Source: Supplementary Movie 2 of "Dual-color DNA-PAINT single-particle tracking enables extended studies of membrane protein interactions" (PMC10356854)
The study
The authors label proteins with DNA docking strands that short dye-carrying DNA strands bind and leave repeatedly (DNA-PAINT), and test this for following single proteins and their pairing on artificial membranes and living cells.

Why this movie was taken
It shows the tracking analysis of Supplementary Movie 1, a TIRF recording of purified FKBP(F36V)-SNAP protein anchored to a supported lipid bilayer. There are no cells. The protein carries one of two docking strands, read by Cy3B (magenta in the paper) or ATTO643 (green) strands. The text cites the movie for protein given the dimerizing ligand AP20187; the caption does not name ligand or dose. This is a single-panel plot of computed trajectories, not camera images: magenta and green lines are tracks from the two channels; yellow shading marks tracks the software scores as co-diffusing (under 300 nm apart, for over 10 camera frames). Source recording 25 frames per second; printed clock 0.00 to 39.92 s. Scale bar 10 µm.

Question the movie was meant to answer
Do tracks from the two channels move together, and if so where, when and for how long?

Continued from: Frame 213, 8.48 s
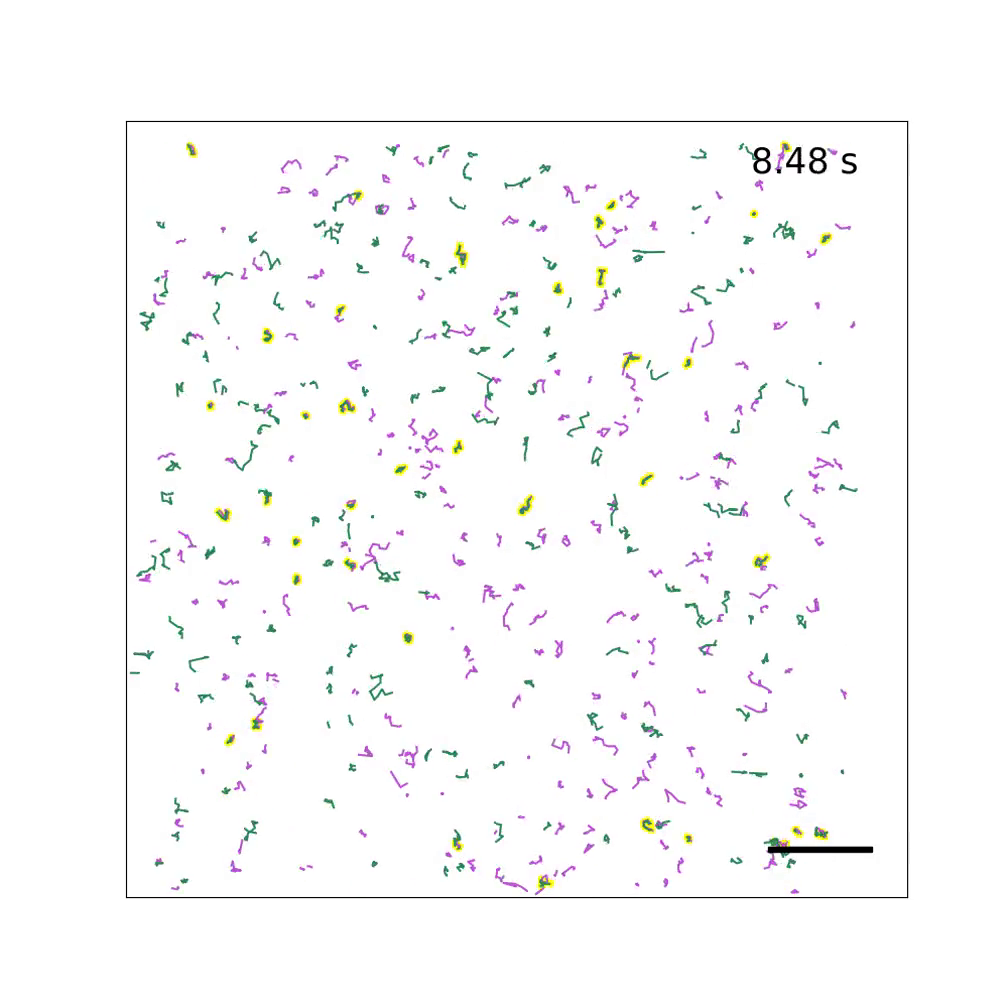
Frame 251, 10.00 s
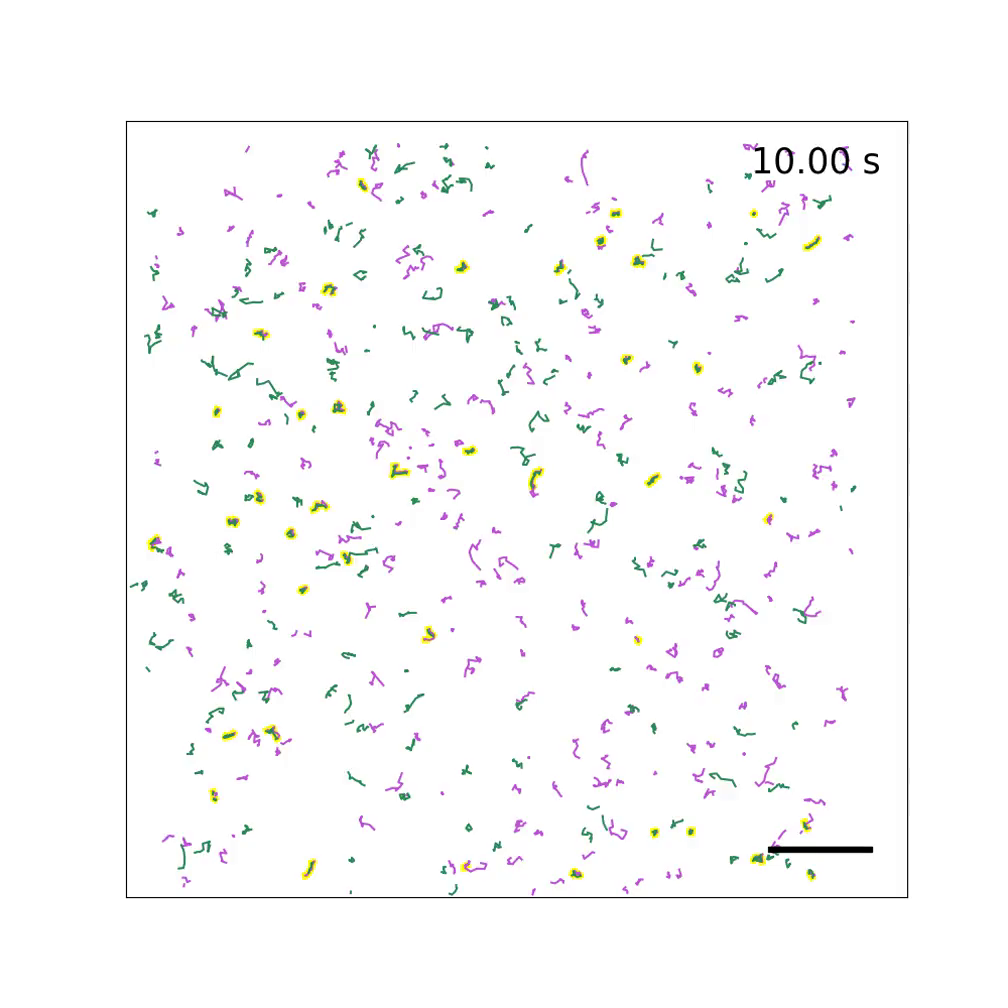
The linked proteins stay together and keep diffusing: about 35 of nearly 40 marked Cy3B–ATTO643 pairs can be followed across this 1.52 s, so typical marks last at least about ten seconds, unless replacements are inflating the match.

Two pairs, one in the upper right-centre and one at the right, each travel about 4 µm with both proteins moving together, which chance overlap could hardly sustain. The median displacement is about 1 µm, and with these long excursions the average mobility is roughly 0.4 µm²/s. The upper-right pair remains fixed. The two close pairs near the top move from 2 to 3 µm apart, supporting separate dimers.

A pair near the upper-left edge loses its mark by 8.96 s, possibly by leaving the field. Several marks appear by 9.44 s; one at the lower left is gone by 10.00 s. Such short marks could be chance encounters or brief dye binding to existing dimers.

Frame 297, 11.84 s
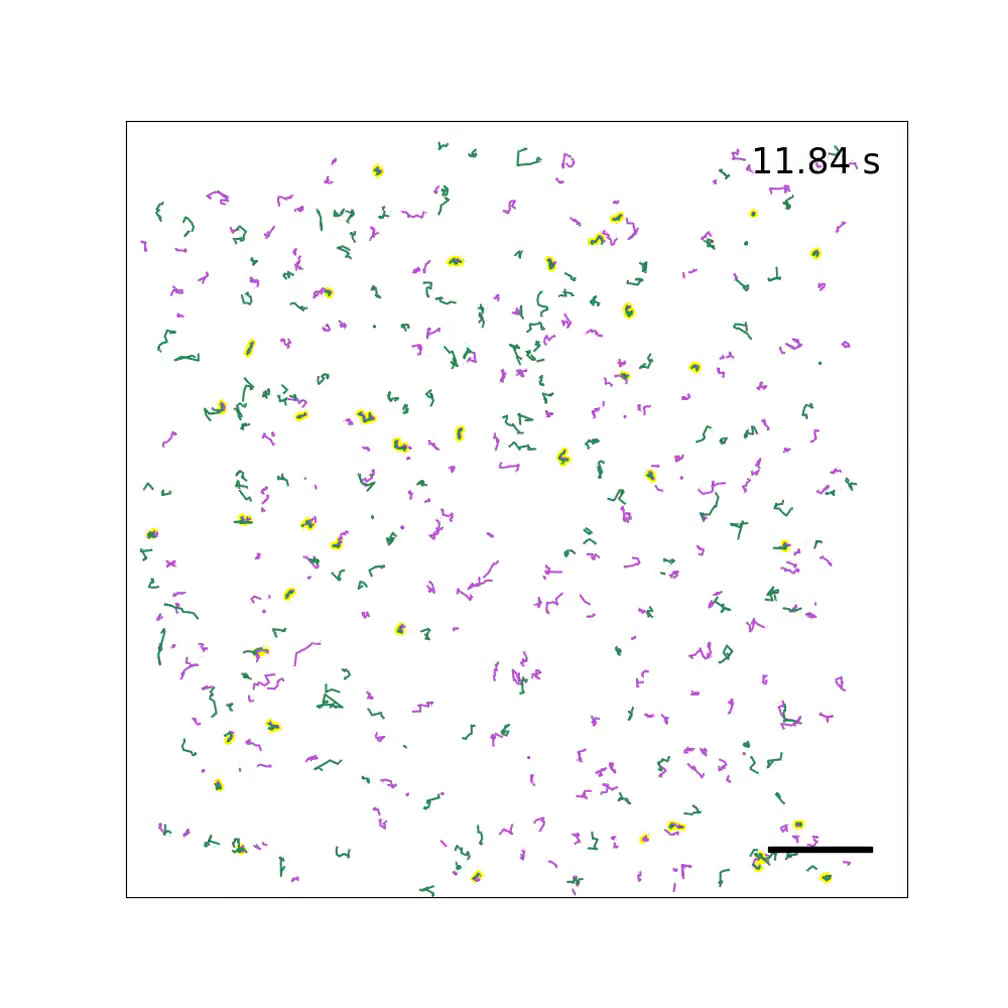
Most protein pairs again stay linked while diffusing: roughly 34 of 40 marked Cy3B–ATTO643 pairs can be followed across this 1.84 s, still fitting mark lifetimes near ten seconds. One pair in the upper right-centre moves almost 5 µm in a run of successive steps while staying marked, the strongest support yet for mobile, physically linked proteins. The fixed pair at the upper right still does not move.

The clearest losses follow encounters left of centre, where five marked pairs become three. Two pairs approach from nearly 4 to about 1.5 µm by 10.88 s, overlap by 11.20 s and leave one mark; two neighbours also close in before one mark is lost. Because the ligand should bridge only two proteins, fusion into a larger complex is unlikely. More probably, crowding confused the tracking or one pair lost a dye, so mark loss need not mean dimer separation. A mark lower right of centre is gone by 10.32 s without such an encounter, but it had lasted only about a second, so brief chance overlap could explain it.

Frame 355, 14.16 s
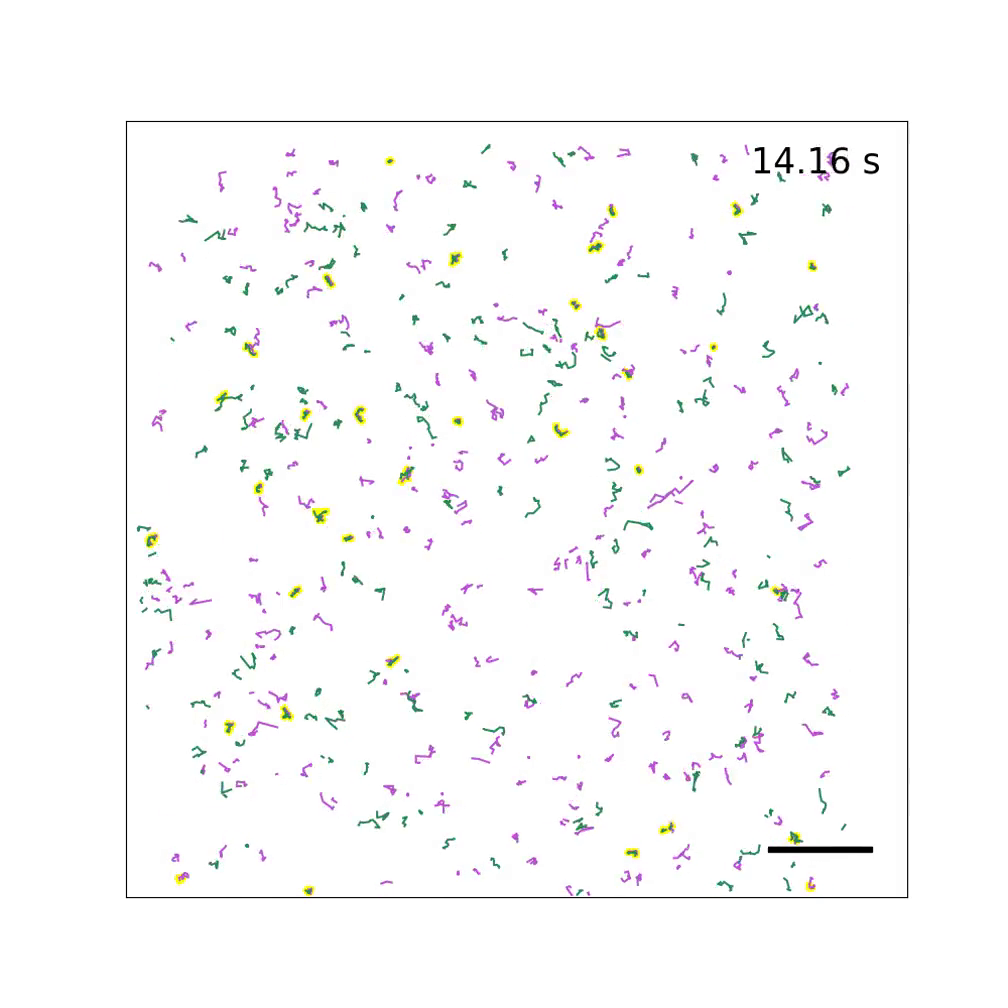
Most protein pairs stay linked as they diffuse: about 32 of 37 marked Cy3B–ATTO643 pairs can be followed across this longer interval of 2.32 s. That fits mark lifetimes of ten seconds or more, unless nearby replacements inflate the match. The total dips to about 34, too small a change to suggest net dimer dissociation.

The pair held at the upper right comes free at about 12.0 s, having stayed within about 0.1 µm for some eight seconds, and moves nearly 2 µm by the end of the interval with its mark kept. A pair that moved, stopped and moves again was probably caught temporarily, perhaps at a bilayer defect, and stayed linked throughout.

Right of the upper centre, two pairs move about 4.5 and 3.5 µm on different paths, closing from nearly 9 to under 4 µm apart, and both keep their marks. One at the right also covers about 4.5 µm.

Several losses fall in the lower left, two by 12.24 s. Dimer separation, dye exchange or interrupted tracking could explain them. Two new marks near the lower edge may be entering pairs.

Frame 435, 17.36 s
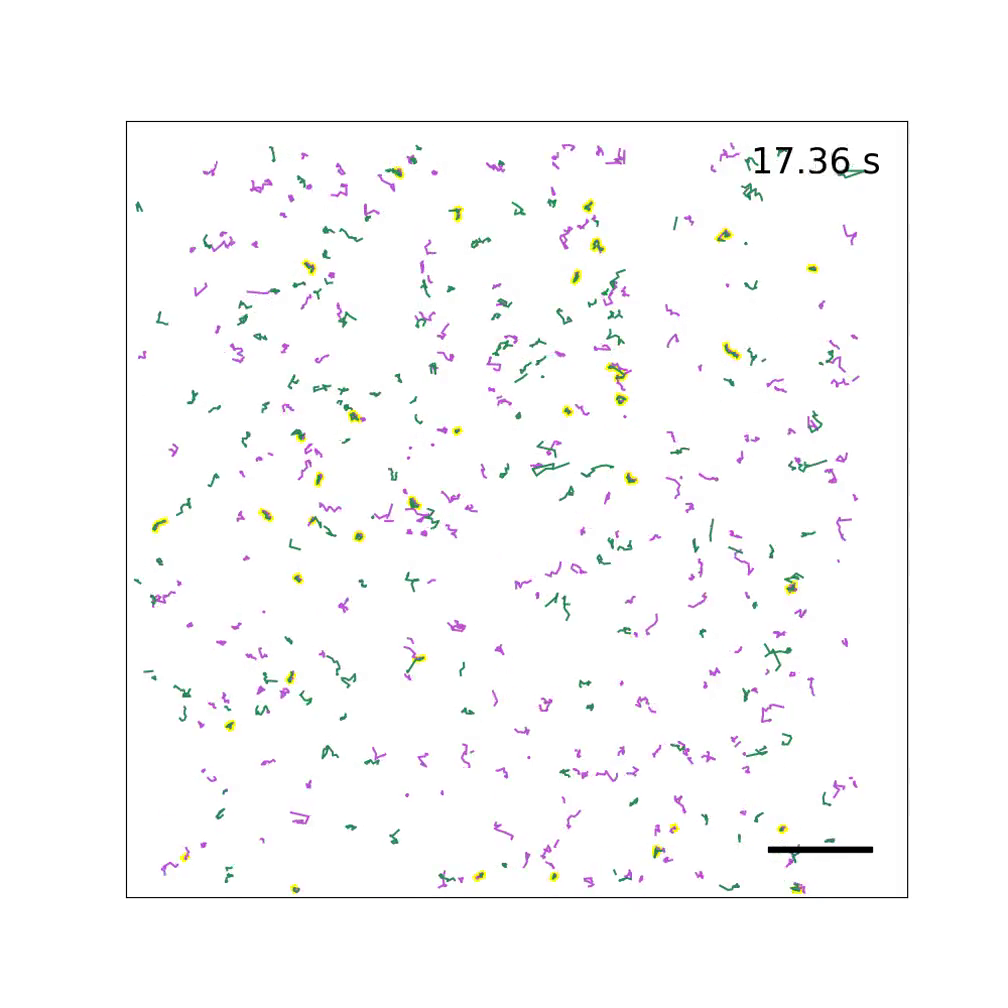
The linked proteins mostly stay together while diffusing: about 30 of 34 marked Cy3B–ATTO643 pairs can be plausibly followed across this longer 3.2 s, again fitting mark lifetimes of ten seconds or more, although nearby replacements could inflate the match. Typical displacement is about 2 µm, consistent with 0.3–0.5 µm²/s. One pair above the centre moves over 4 µm, mostly after 15.76 s.

Right of the upper centre, two pairs approach, show only one elongated mark at 15.76 s, then show two again by 16.32 s and stay 2–3 µm apart. Fusion is therefore unlikely; crowding probably confused the tracking, or one dimer briefly lost a dye.

Two pairs at the upper left lose their marks by about 15.8 s, by separation or dye exchange. Two marks appear near the lower edge, possibly entering pairs, so the total stays near 34.

Several hundred tracks remain, but the two channels are diverging: Cy3B tracks are about as numerous as at the start, while ATTO643 tracks are about a sixth fewer. Dye-strand exchange seems to offset bleaching better for Cy3B than for ATTO643.

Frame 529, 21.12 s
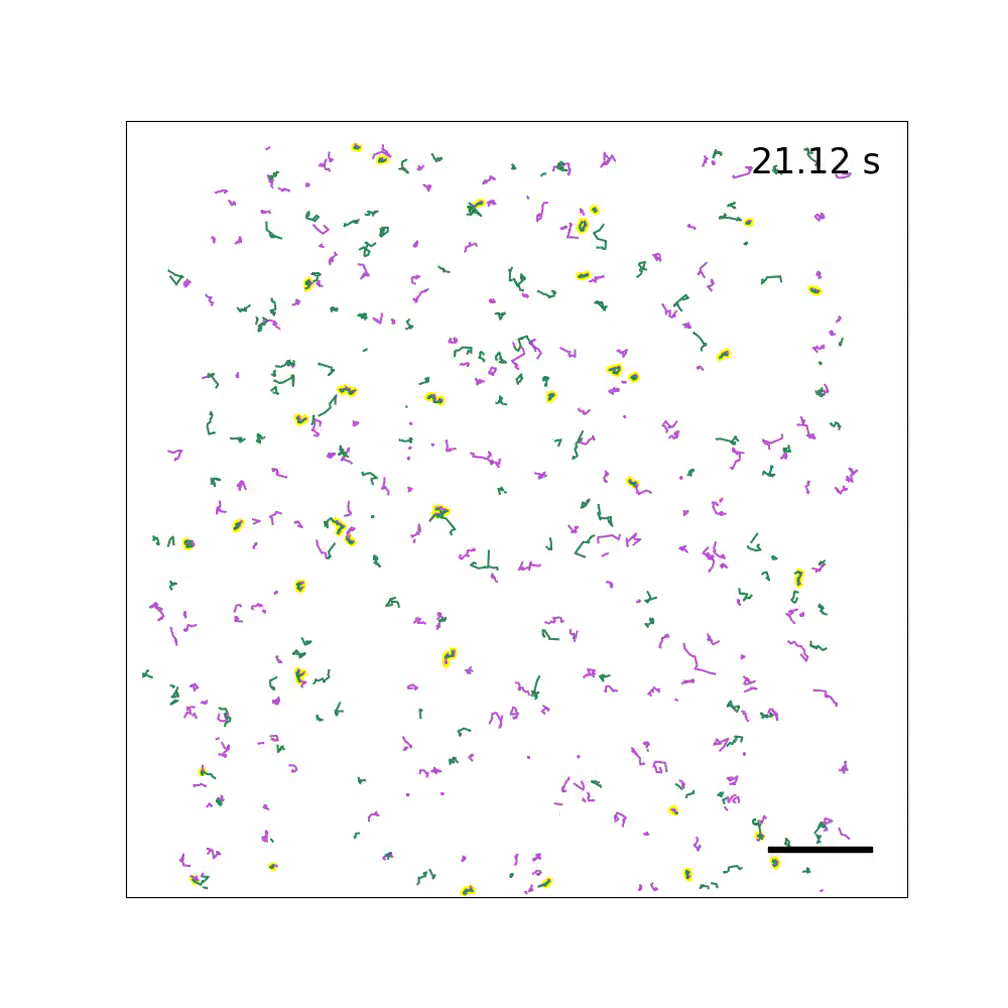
Most paired proteins remain linked while diffusing: about 25 of 35 marked Cy3B–ATTO643 pairs can be followed across this 3.76 s, still fitting mark lifetimes of about ten seconds. New marks replace most of those lost, so the total stays near 34, with no sign of large net dissociation.

Left of centre, two pairs wander from about 7 to under 2 µm apart after 18.56 s yet stay distinct. Upper right of centre, two others close from 4 to about 2 µm, each keeping its mark. Both fit independent dimers meeting by diffusion.

Mobility still varies. One pair above the centre hardly moves until 19.2 s, then travels over 3 µm, perhaps released from a bilayer defect. No other followed pair stays truly fixed through the interval; even the slowest wanders nearly 1 µm. The once-fixed upper-right pair shifts another 2 µm, confirming it is mobile.

Several Cy3B-only dots recur at fixed spots, probably surface-stuck strands or proteins. They carry no mark, so they do not inflate the pair count.

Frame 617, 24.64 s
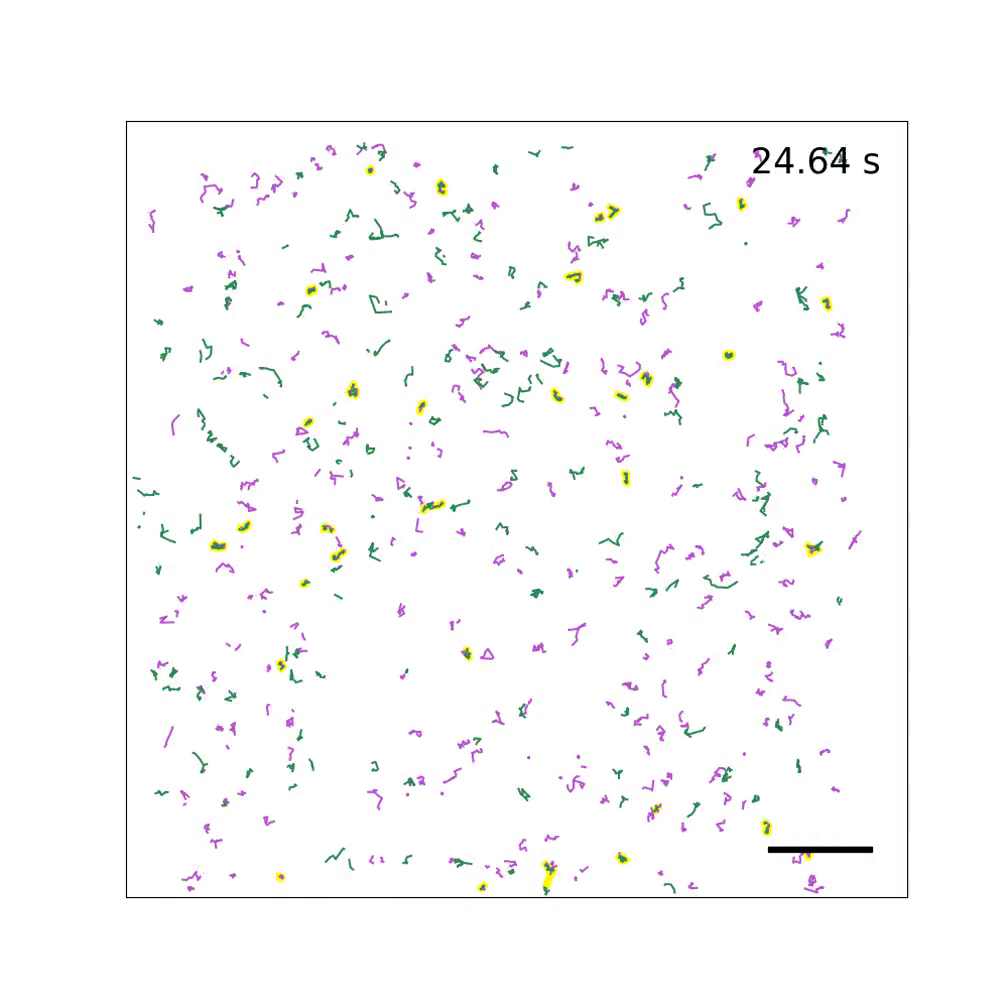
The linked proteins mostly stay together and keep diffusing: about 26 of 35 marked Cy3B–ATTO643 pairs can be followed across this 3.52 s. The total falls to about 30 near 22.2 s and is still near 30 at the end, so there may be a small net loss of marks.

Part of that loss is temporary. At the upper right of centre, two close pairs show only one mark at 22.24–22.88 s and two again by about 23.9 s. Below them, one of two neighbours seems to lose its mark for about 2 s before two appear again, nearly 3 µm apart. Crowded tracking or dye exchange is more likely than dimers fusing or separating.

A pair near the centre wanders about 4 µm away, then returns to within about 1 µm of its start, as Brownian motion allows. Another above and to its right makes a 2 µm excursion and turns back, so a small net shift alone is weak evidence for pinning.

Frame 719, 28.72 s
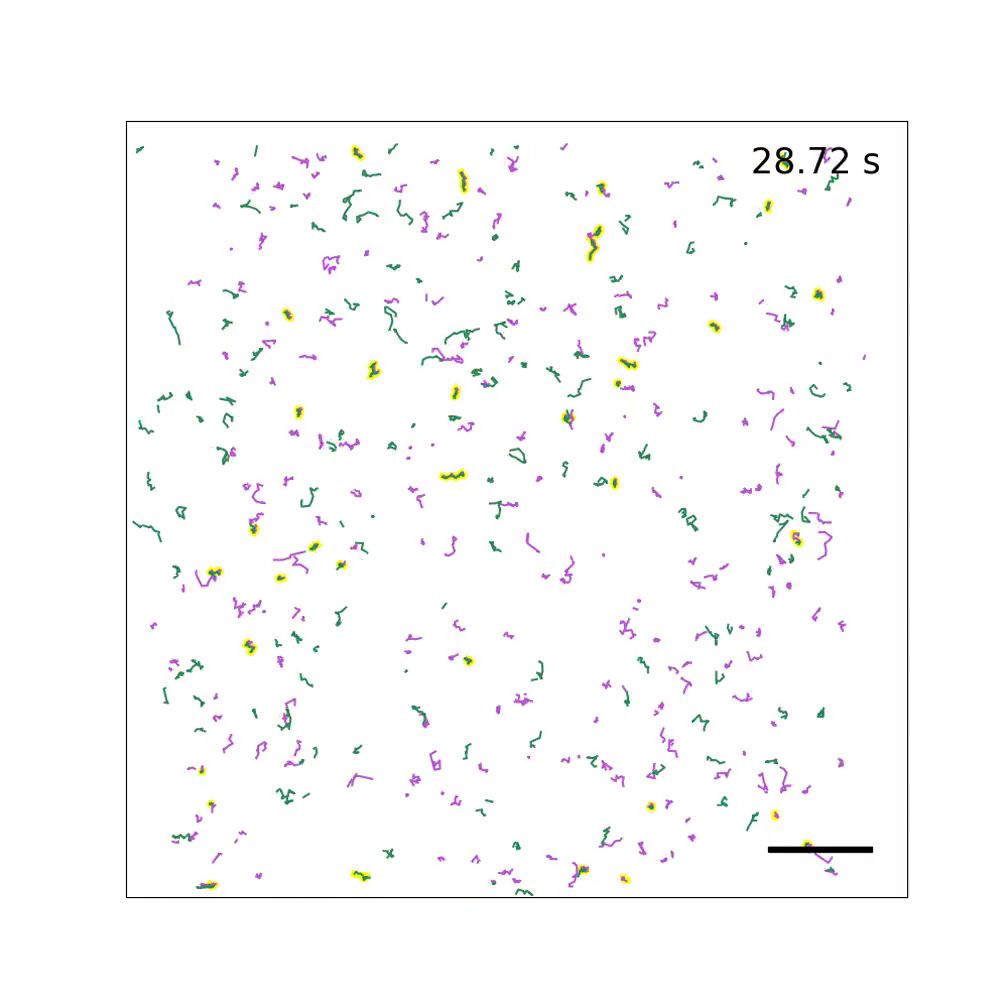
The linked proteins stay together and keep diffusing: about 25 of 31 marked Cy3B–ATTO643 pairs can be followed across this 4.08 s. The total rises slightly, to about 33, so there is no net dissociation here. Typical displacement is now about 2.3 µm, near 0.3 µm²/s. Growth from about 1 µm over 1.5 s is roughly what free Brownian motion predicts, so most pairs are not confined.

At the upper right of centre, one of two close pairs moves off to about 4–5 µm, while a third closes from about 6 to under 2 µm of the other. All three keep their marks, as independent dimers should. Below them, two pairs nearly overlap at 26.7–27.4 s, then separate again.

Two marks at the lower left appear by 25.28 s and persist, through dimer formation or dyes binding existing dimers. One of them stays within about 0.1 µm from the start, so it is probably pinned at a bilayer defect and is weaker evidence of dimerization. A pair below the centre moves little, but it wanders about 1 µm and is slow rather than fixed.

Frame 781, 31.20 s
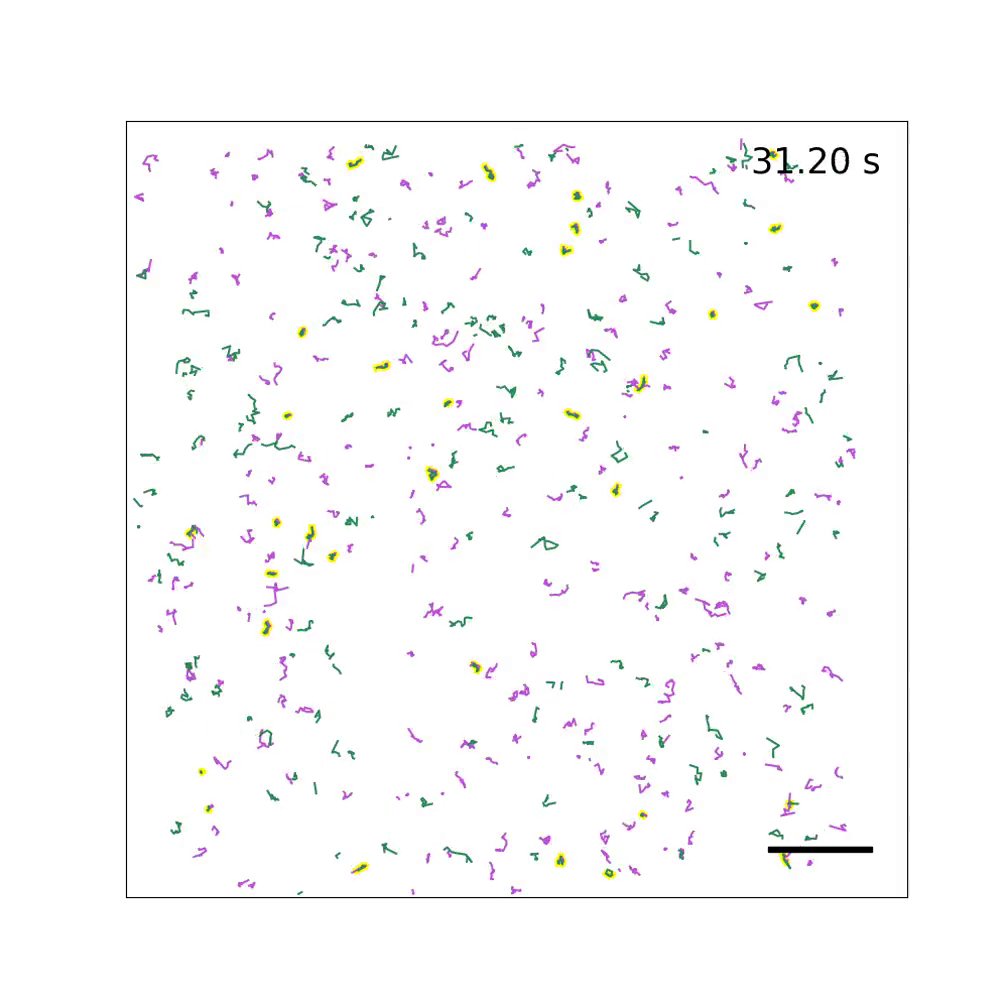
The linked proteins mostly keep diffusing together: about 28 of 33 marked Cy3B–ATTO643 pairs can be followed across this 2.48 s, and the count slips only slightly. Displacements still imply about 0.3 µm²/s. Two pairs, one at the left and one at the right, each travel over 4 µm while marked, strong evidence for mobile, linked pairs.

In the upper right-centre, an elongated mark resolves into two by 30.80 s, just over 2 µm apart, with a third pair about 3 µm beyond. As before, this fits separate dimers meeting by diffusion. Below them, two pairs close in, appear as one mark, resolve by 30.40 s and show one again at 31.20 s. That loss is probably crowded tracking.

A pair at the lower left loses its mark by 29.60 s, perhaps leaving the field, and the fast one at the right loses its mark by 31.20 s, by separation, dye exchange or steps too large to link. Of the two recent lower-left marks, the pinned one still sits on its spot, while its neighbour drifts slowly.

